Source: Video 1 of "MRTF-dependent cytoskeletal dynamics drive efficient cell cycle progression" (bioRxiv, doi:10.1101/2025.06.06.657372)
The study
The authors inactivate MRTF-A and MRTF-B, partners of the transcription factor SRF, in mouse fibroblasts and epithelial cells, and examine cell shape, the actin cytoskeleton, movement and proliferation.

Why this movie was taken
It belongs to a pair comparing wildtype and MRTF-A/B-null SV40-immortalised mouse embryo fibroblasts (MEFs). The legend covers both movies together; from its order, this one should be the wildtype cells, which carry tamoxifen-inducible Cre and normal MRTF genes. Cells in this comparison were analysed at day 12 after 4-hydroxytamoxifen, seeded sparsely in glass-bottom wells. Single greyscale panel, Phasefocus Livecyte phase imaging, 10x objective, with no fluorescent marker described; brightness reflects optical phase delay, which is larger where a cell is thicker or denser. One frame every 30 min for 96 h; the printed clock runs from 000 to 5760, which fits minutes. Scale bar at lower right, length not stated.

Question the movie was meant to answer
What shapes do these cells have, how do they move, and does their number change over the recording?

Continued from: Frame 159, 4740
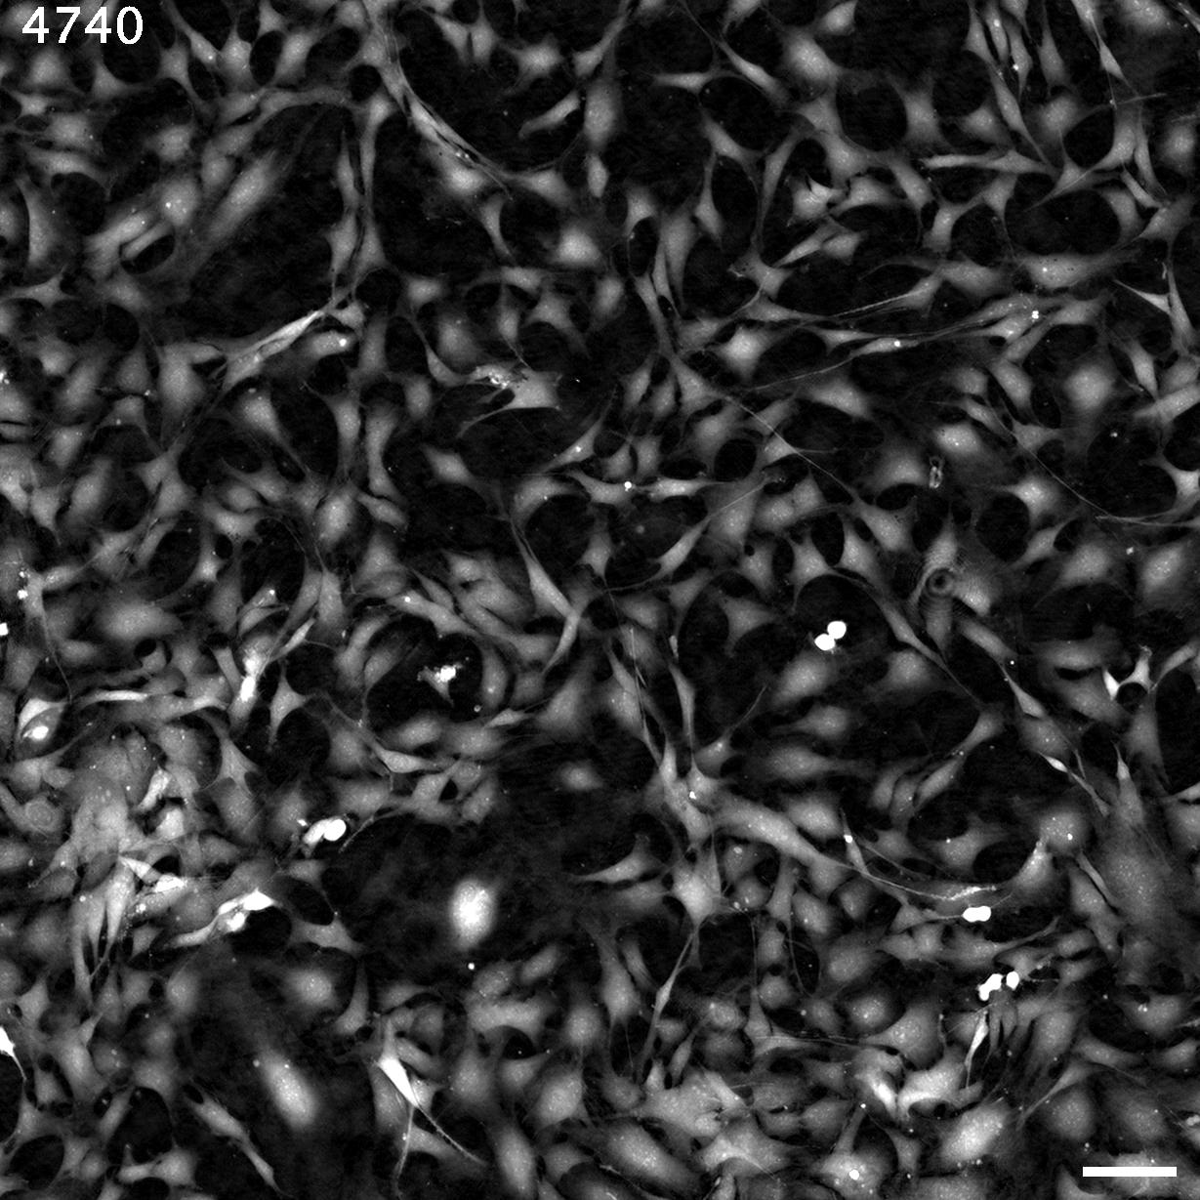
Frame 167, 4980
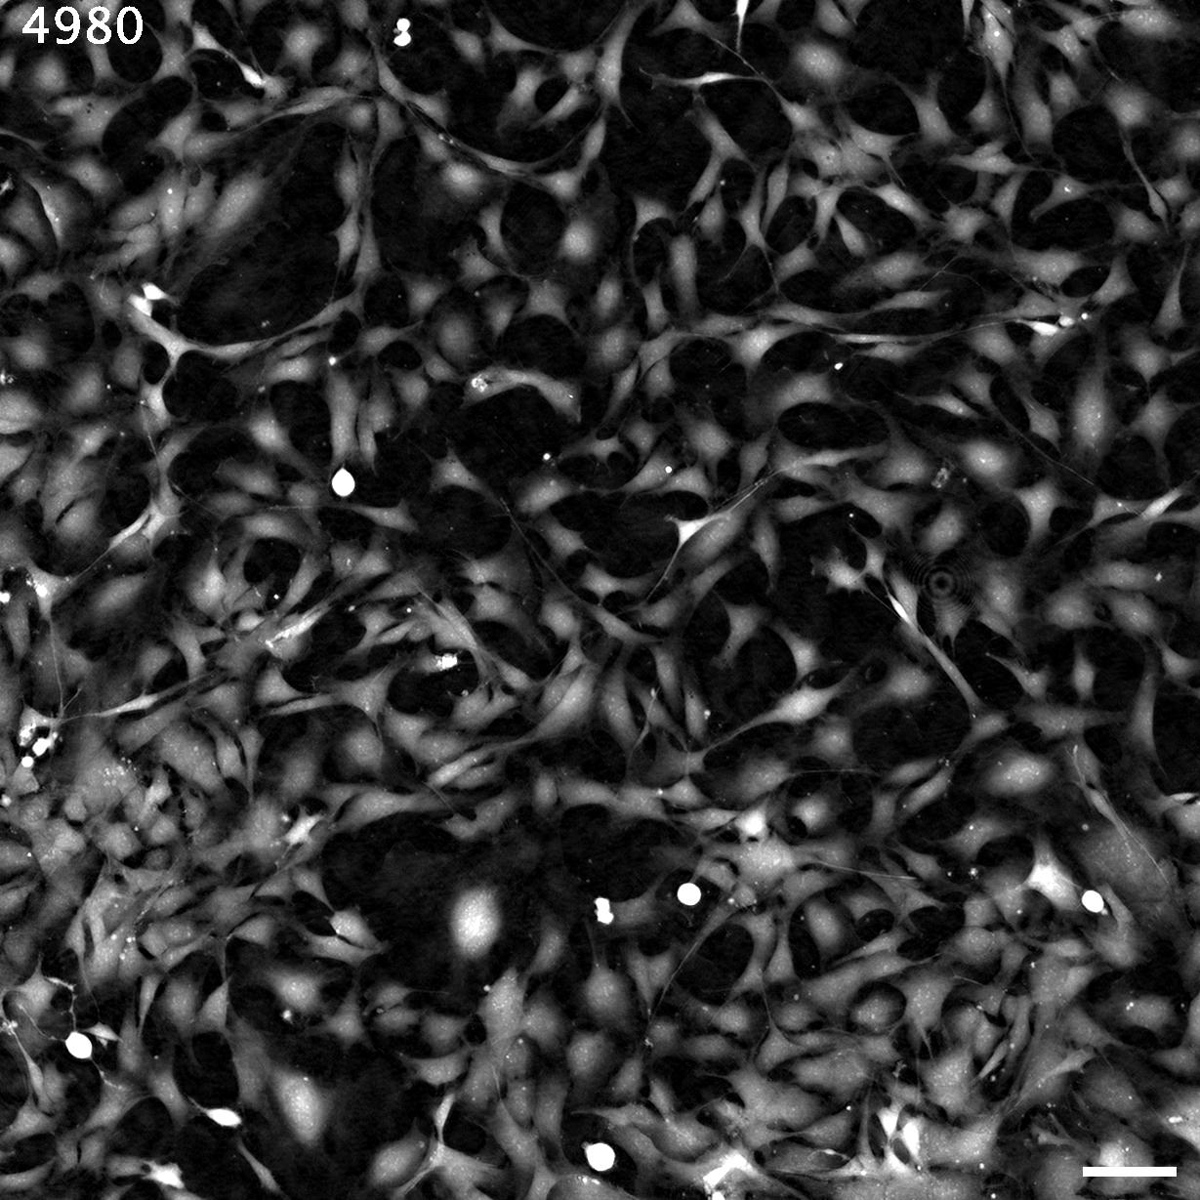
The fibroblasts keep entering mitosis without visible contact arrest: at least five compact spheres and two lobed pairs are present at clock 4980. Near the upper-left gap, two adjacent cells along a strand are round by 4860 and form pairs by 4890. One pair has respread into the strand by 4950, while the other is still compact then and opens into wedges at 4980. Daughters probably re-adhere along retraction fibres or neighbours, so division need not break the strand. In the lower-left patch, a dense teardrop at 4770 is a sphere at 4800, a lobed pair by 4830, and has merged into the flattened layer by 4950.

One spread cell rounds at 4770 beside granular debris, is a clean pair by 4800 and is flattening by 4830, while the debris stays put; the debris is therefore probably a corpse beside a dividing cell. At the left edge, a dense body at 4950 becomes two compact bodies at 4980 next to condensed granules already there at 4890, again probably a division beside an older corpse. The ragged corpse and undivided ellipsoidal giant persist. The lower-left and lower-right patches are now nearly continuous, though oval gaps remain elsewhere between curved cells.

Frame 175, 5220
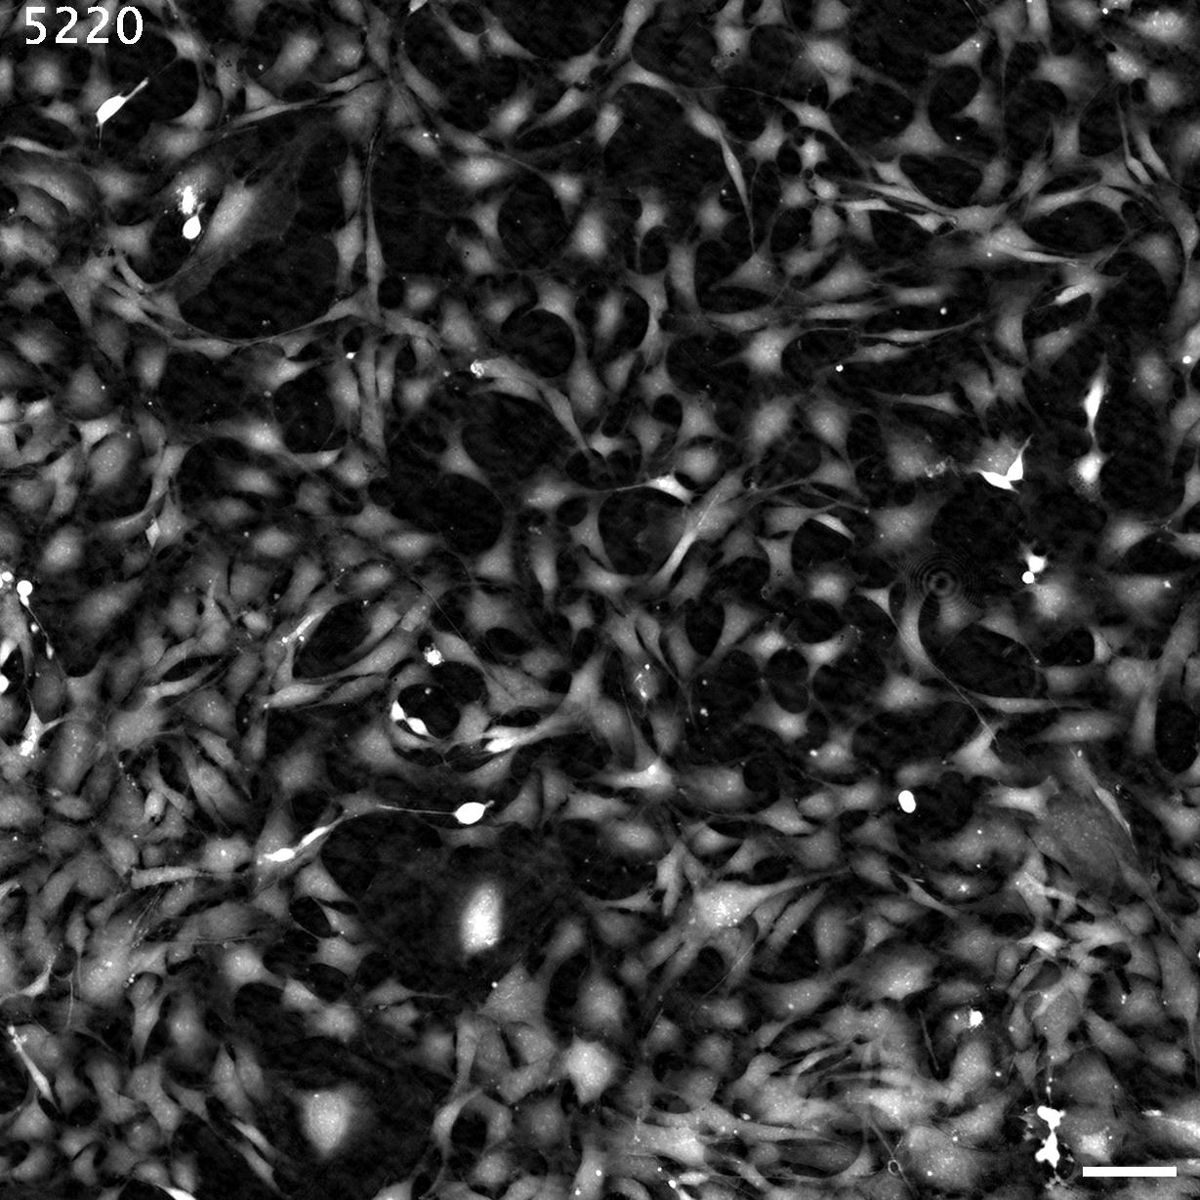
The fibroblasts still round, cleave and re-adhere rapidly at this density. Right of centre, a long-tailed spindle gathers into a dense body by clock 5010, with part of its process still attached. It is a pair by 5070, then two bodies pulling apart along one axis at 5100 and flattened cells by about 5190. The daughters thus start crawling apart soon after cleavage, probably by gripping along attachments left at rounding.

Higher on the right, three neighbours round up between 5100 and 5130. Two are separating wedges or tapered cells by 5190–5220, while the third, paired by 5130, is still compact at 5220, so respreading speed varies between cells.

Below the ragged corpse, two neighbours divide in turn: one is round at 5130, has parted along its fibres at 5160 and is flattening by 5190; the second is rounded at 5160–5190 and paired by 5220. Nearby death does not block division. At the lower right, a sphere at 5190 with fibres at both ends becomes a branched, beaded chain with two main masses at 5220: blebbing division is likelier than fragmentation. The ellipsoidal giant remains undivided. In the upper-left gap, a very large cell extends a thin sheet, probably a lamella, yet gaps persist.

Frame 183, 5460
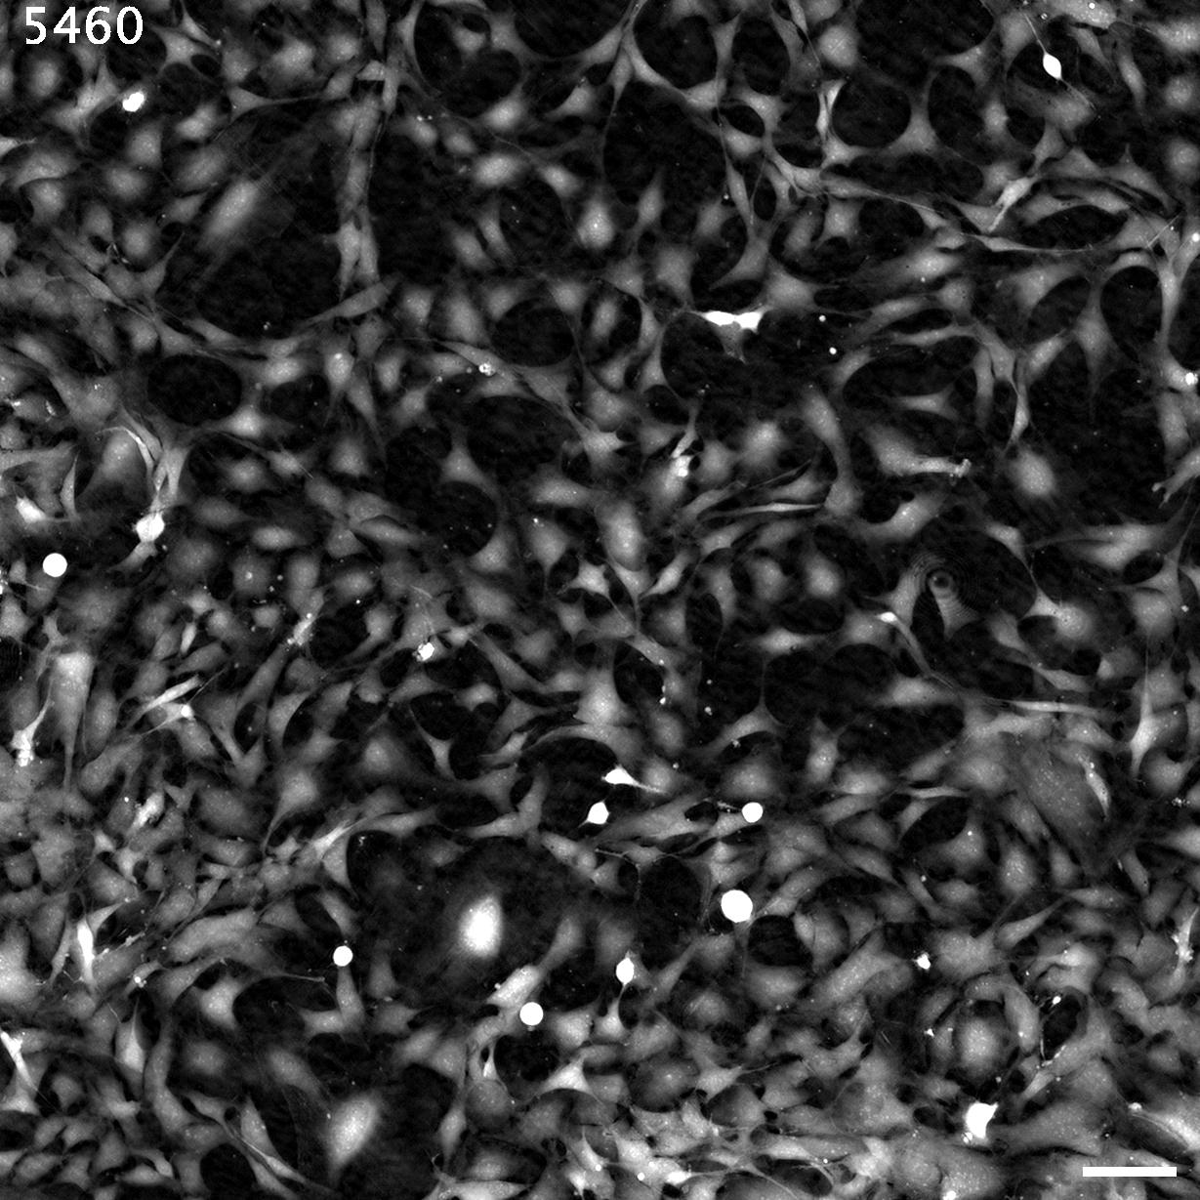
The fibroblasts are still entering mitosis in the crowded lower half, and another large cell joins them. This broad, granular cell right of the ellipsoidal giant keeps long processes through clock 5370. It is a large sphere by 5430 and still one at 5460, so adhesion release and cortical rounding dismantled its spread shape within an hour; its cleavage is not yet visible.

Beside it, a smaller cell goes through the whole cycle: thickened at 5310, round at 5340, paired at 5370, elongating at 5430 and flat by 5460. Just above, a dense spindle at 5430 appears to have collapsed into a sphere by 5460. Mitotic entry thus stays quick despite close neighbours, consistent with weakened Rb and p53 checkpoints.

The lower-right beaded chain is thinner at 5250 and no longer evident there by 5310, which favours respreading daughters over persistent debris. The ellipsoidal giant remains undivided and the ragged corpse persists. At least five spheres remain at 5460, while curved cells still border open gaps above, so division continues without sheet formation.

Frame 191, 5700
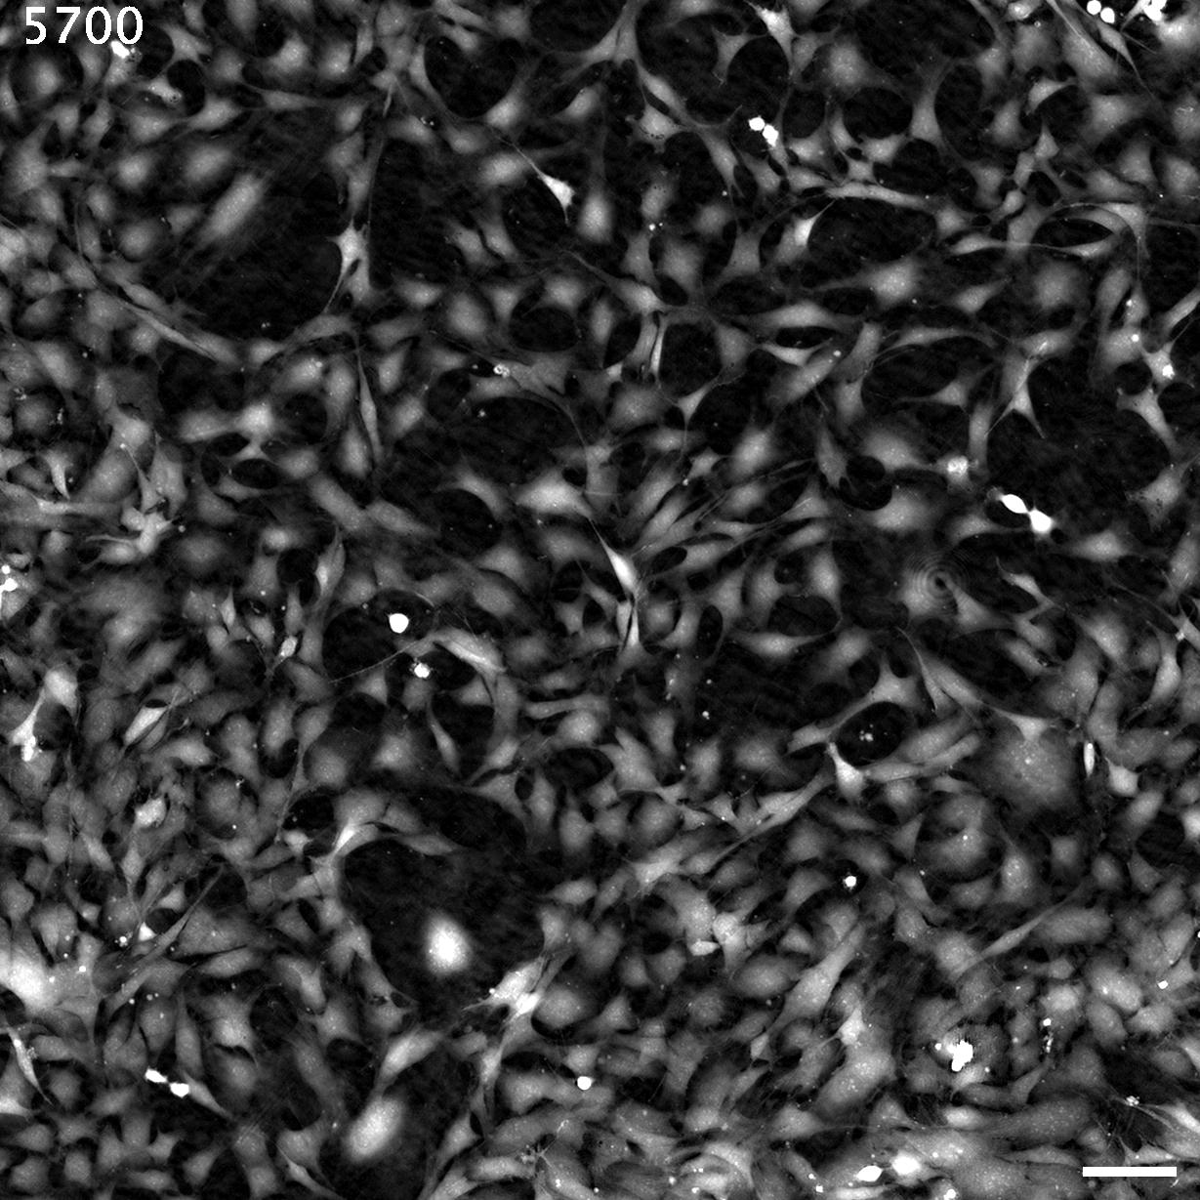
The fibroblasts are still dividing near the end of the recording, and two large cells carry rounding through to division. The one that rounded by clock 5460 is two-lobed at 5490, forms paired crescents around a gap at 5520 and is two flattening bodies side by side by 5550–5610. At the left side, another large cell is dense at 5490 and a sphere with thin, beaded fibres still attached by 5550. It becomes a branched chain stretched between fibres at 5610, two bodies drawing apart along one axis at 5640, and two flattened cells by 5700. These fibres probably guide respreading, since the daughters spread where the fibres were anchored; the outcome excludes fragmentation.

Right of centre, a sphere at 5610 is a pair by 5670 and has separating, tapered daughters by 5700. At the lower right, a spread cell's place is taken by a ragged cluster at 5490 that stays condensed, suggesting collapse and death, while a sphere beside it divides by 5550.

The ellipsoidal giant remains undivided; faint material around it suggests that its thin lamella fills part of the apparent gap. Population density is far above the start, yet most cells remain separate spindles and triangles, consistent with proliferation without strong contact inhibition.

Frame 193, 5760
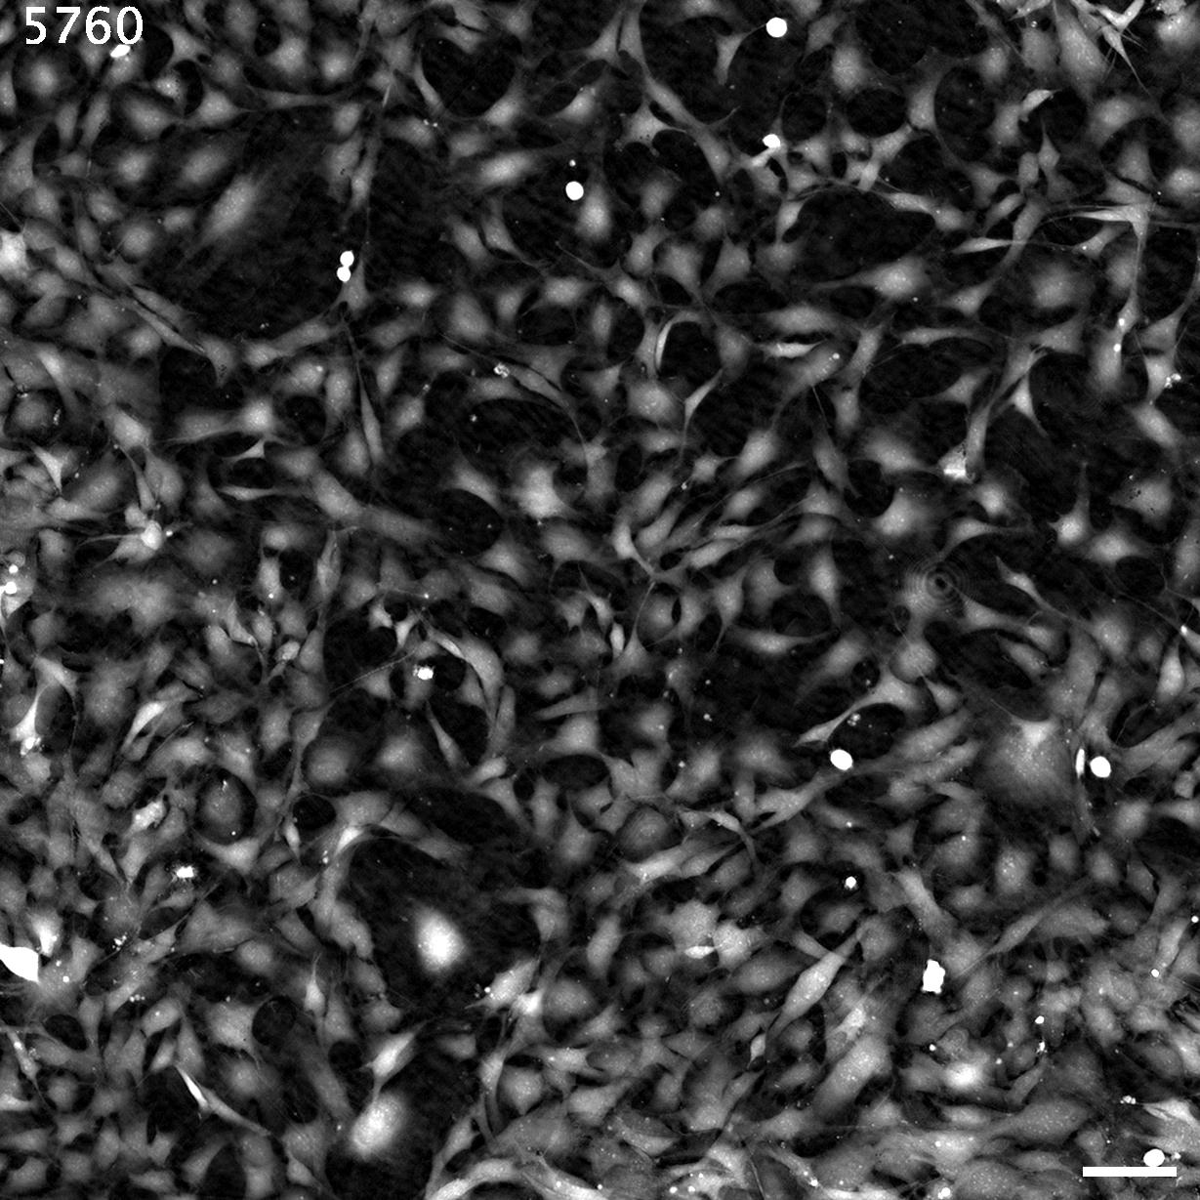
The fibroblasts are still entering mitosis and cleaving within an hour at the end of the recording. Beside the upper-left gap, a dense triangular cell rounds with a short tail by clock 5730 and is a pair by 5760. Next to the persistent ragged corpse, a sphere at 5700 pairs by 5730 and gives small angular cells by 5760. Right of centre, the tapered daughters have flattened by 5730, so adhesion re-forms quickly. A large left-edge cell contracts to a dense wedge, perhaps before rounding, although recoil would look similar.

A new ragged body in the lower left could be a dying or blebbing cell. The lower-right cluster has moved off intact by 5760, leaving a broader dense cell at its old site, which favours a loosened corpse over respreading. The ellipsoidal giant never visibly divides.

Over 96 h, presumably with MRTFs intact, the number of cell bodies in the field rises about threefold, from roughly 170 to 500, outpacing scattered deaths. The cells keep polarised mesenchymal shapes and leave open gaps, with no visible proliferative arrest.

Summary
Mouse fibroblasts crawl as polarised spindles and triangles. Known actin, adhesion and contractility programmes, supported by MRTF–SRF transcription in other work (PMC4018493), would allow the protrusion, grip and rear retraction seen here. The cells start sparse (clock 000) and by 720 have rearranged into open ground, many with fine tails. A clear division at 1050–1380 shows the recurring cycle: a spread cell detaches and rounds, splits, and its daughters respread. From 1830 onward many cells complete rounding and cleavage in about an hour and respread within a few hours. One spindle sends a long process ahead and then slides its body into it (2070–2280). Very large cells also enter mitosis: one founder giant divides in two at 2370–2580, while the other stays round from 2670 to 2790, lobes unevenly and probably fails cytokinesis by 3180. Other large cells divide in two (3060–3390, 4140–4320, 5430–5610). Deaths are scattered; in one case both daughters of a division turn granular (3720–3930). By 3660 cells line up in strands around rounded gaps. By 5760 the field is crowded, cells in dense areas are shorter and more polygonal, and division continues. SV40 large T probably contributes by weakening Rb and p53 checkpoints.

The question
The cells are mostly spindle-shaped or triangular, with drawn-out processes. They become more compact where crowded, and a few are very large. They move individually, extending, retracting and sliding along their own processes, without forming a closed sheet; crude linking of cell bodies gives a typical net displacement over 6 h of about a third to a half of the scale bar. Their number rises about threefold, from roughly 170 to 500 cell bodies, while occupied area rises from under a fifth to over half of the field. The repeated divisions, such as 1050–1380 and 4440–4500, indicate that proliferation drives much of this, though some migration across the field edge is possible. In the companion movie, presumably the null cells, far fewer cells are present, many sit as discs in nearly stationary clusters, and the same linking gives about a tenth of the scale bar over 6 h, although some still divide. This supports the wildtype identity inferred from the legend and a role for MRTFs in polarised movement, but starting densities differ, so growth rates should not be compared from these two fields alone.

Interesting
First, giant cells can keep cycling. One founder giant, with about five times the projected area of a typical mitotic cell, cleaves cleanly (2370–2580), whereas the other is delayed and its two bodies merge into one undivided cell (2670–3180). They may be polyploid; in other cells, loss of Rb and p53 function permits continued polyploidisation (PMC11711630). I am confident about the rounding and delay, moderately about failed cytokinesis, and less about ploidy. Live imaging of H2B and centrin, with DNA content measurement, would test this.

Second, rounded cells often keep thin processes or beaded fibres, and daughters separate along them. Beaded chains that look like fragmentation resolve into two flattened cells (4320–4410, 5550–5700). Retraction fibres are known to carry a memory of interphase shape (PMC7614879) and may guide respreading here, which is moderately likely. Membrane and integrin markers, and laser cutting of fibres, would test it.

Third, rounded gaps bordered by curved cells persist through 5760 despite crowding. Contractile tension with weak sheet-forming adhesion could maintain them, but this is tentative, since thin lamellae of giant cells may fill some. Membrane labelling would show which are empty, and myosin inhibition or laser ablation would test for tension.

